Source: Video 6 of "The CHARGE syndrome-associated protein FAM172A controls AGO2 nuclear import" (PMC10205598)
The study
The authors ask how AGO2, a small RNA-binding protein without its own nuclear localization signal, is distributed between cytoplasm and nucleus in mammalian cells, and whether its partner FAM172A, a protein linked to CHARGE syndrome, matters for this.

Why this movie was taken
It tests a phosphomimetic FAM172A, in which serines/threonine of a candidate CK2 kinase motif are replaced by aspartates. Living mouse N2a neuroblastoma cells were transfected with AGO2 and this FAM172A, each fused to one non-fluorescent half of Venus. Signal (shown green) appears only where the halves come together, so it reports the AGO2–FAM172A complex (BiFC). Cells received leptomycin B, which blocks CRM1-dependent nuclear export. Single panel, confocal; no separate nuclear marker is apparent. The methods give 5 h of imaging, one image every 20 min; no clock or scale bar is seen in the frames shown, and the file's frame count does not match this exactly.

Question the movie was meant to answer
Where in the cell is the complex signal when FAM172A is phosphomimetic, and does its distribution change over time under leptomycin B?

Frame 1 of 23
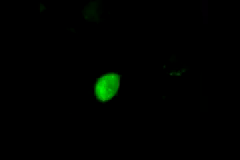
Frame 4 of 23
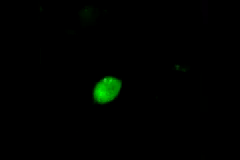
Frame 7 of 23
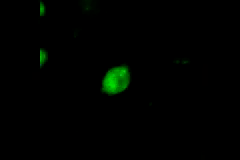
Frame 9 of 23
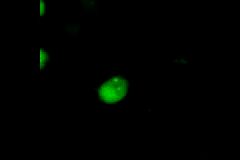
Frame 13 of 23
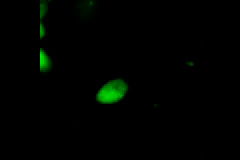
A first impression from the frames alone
No dark nucleus at the first frame: the phosphomimetic complex may already occupy the nucleus. Seen: complex spreads through the whole bright body, with one side about 1.3 times stronger and no bounded dark oval. From the earlier notes, the companion movies with unmodified or phosphodead FAM172A begin with a dark nucleus. Inference: negative charge at the CK2 motif may permit entry before filming, even while export was still active, so export block would not be needed to reveal nuclear complex. The delay between drug addition and frame 1 is not given, and thick cytoplasm over the nucleus could hide a dark oval.

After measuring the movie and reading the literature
Phosphomimetic complex is partly nuclear from the start
The first images of one cell carrying the phosphomimetic protein show glow throughout the cell with no deeply dark nucleus, unlike cells in the companion movies, and the paper already plots and states that this mutant starts with more complex in the nucleus.

What cannot be tested comes first: this cell has no nuclear dye and no frame before the drug, so the movie alone cannot show that its nucleus is filled at the start.

In this assay fluorescence marks AGO2 bound to FAM172A. The one whole bright phosphomimetic cell begins without a deeply dark nucleus. Frames 1-3 are the same picture and so are 4-5, so this is one cell at two time points. One lobe is 1.30-1.33 times brighter than the rest. Rescaled to the same area, darkest over brightest interior is 0.67 here, against 0.24 for wild type, 0.23 and 0.00 for phosphodead, 0.05 for the import-signal mutant and 0.44 with CK2 inhibitor at first frames; 6 of 6 companion cells have a dark zone encircled by brighter signal. The rounded ivermectin cell is the near miss (0.56, later 0.78), so cell rounding lowers contrast.

Simulated nuclei in the same outline set the limits. A central nucleus at 0.78 of cytoplasm or darker would have been seen in 30 of 30 runs. An off-centre nucleus at 0.62 was fully encircled in only 7 of 30, and the observed 1.30 ratio fits it as well as a brighter nucleus. A deeply dark nucleus is excluded; a mildly dim one at the edge is not.

The reader's idea, that negative charge admits the complex before export is blocked, is broadly the paper's own result. Figure 5D, read by eye, gives log2 nuclear/cytoplasmic ratios at time zero of about -0.35 (drug) and -0.68 (vehicle) for phosphomimetic (15 cells per arm), about -1.0 for wild type and -1.3 for phosphodead. The text says basal and drug-induced levels both exceed wild type. DAPI-stained fixed cells agree.

The strong form goes too far. The average phosphomimetic nucleus is still dimmer than cytoplasm at the start, and stays so in vehicle; the printed vehicle cell has a visibly dimmer round body. Export block is needed for enrichment above cytoplasm. The delay between drug and first frame is not given, but wild-type cells with drug start level with vehicle. The molecular mechanism is not tested by this movie.

That a CK2 site beside a nuclear signal favours import is also known from SV40 T-antigen, as described in PMC9317576.

Side note: contrast later rises mainly because the dim region fades (148 to 91) while the bright one changes little (192 to 211). With one cell and no bleaching control this supports no claim.

Conclusion: observation confirmed in 1 of 1 cell, interpretation partly supported, already in the source paper; low interest.

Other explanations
(a) Rounded thick cell, with cytoplasm above or below the nucleus blurring the oval. For: compact cell; rounded V3 cell with WT FAM172A has weak contrast too (0.56, then 0.78). Against: V3 keeps 8/8 sectors; rounded phosphodead vehicle cells in Fig 5C keep an oval. No z-stack, so untestable; about 0.12 as main cause, probably contributes. (b) Drug already acting before frame 1. For: P+ LMB at t0 (-0.35) lies above P+ vehicle (-0.68), delay not stated. Against: vehicle P+ is also above WT, and WT + LMB at t0 equals WT vehicle. About 0.05. (c) Low resolution or display scaling. Against: ovals survive rescaling, no saturation, central simulated nuclei at N:C 0.78 or below detected in 30/30 runs each. About 0.03. (d) Sub-question, compatible with the best explanation: is the frame-1 nucleus the bright lobe or the dim one? The bright lobe keeps its side through frame 19 (-161 to -126 degrees), flips at 21, and is arrowed at 5 h, favouring bright; but an off-centre dim nucleus at N:C 0.62-0.78, the plotted P+ mean, fits the 1.30 ratio as well. About 0.55 bright lobe; undecided.

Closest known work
PMC10205598 (source, opened): same cell, construct and claim; nothing of the finding is left as new beyond one-cell detail. PMC9317576 (RSV M protein, opened): says CK2 sites facilitate nuclear accumulation of SV40 T-ag, with TBB reducing it, and cites (those papers not opened) Rihs 1991 and Xiao 1998, the latter titled 'Negative charge at the protein kinase CK2 site enhances recognition of the SV40 large T-antigen NLS by importin'. Same: CK2 site flanking an NLS promotes import. Differs: other cargo; for RSV M itself TBB raises nuclear signal. PMC7565984 (NUPR1, abstract opening only): phosphorylation in an NLS hampers importin binding, opposite sign. PMC5570423 (TNRC6A NLS, abstract opening only): another AGO partner, no CK2 mimic.

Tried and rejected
Hole-filling basin depth missed the obvious V1 frame-1 nucleus (0.06) because the mask broke there; replaced by the size-matched disc test, which failed at V2 frame 1 for the same reason and was repeated with closed masks (V2 0.05; V4 changed from 0.38 to 0.44). The sector count, first used as evidence against any dark nucleus, was narrowed after simulation showed it misses most off-centre dim nuclei (8/8 in only 7/30 at N:C 0.62). The first crop cut the cell. Puncta as a cytoplasm marker: strongest sit mostly in the dim class, but the detector fires in both, so weak. Neighbour cells are cut by the edge or too faint to serve as replicates.

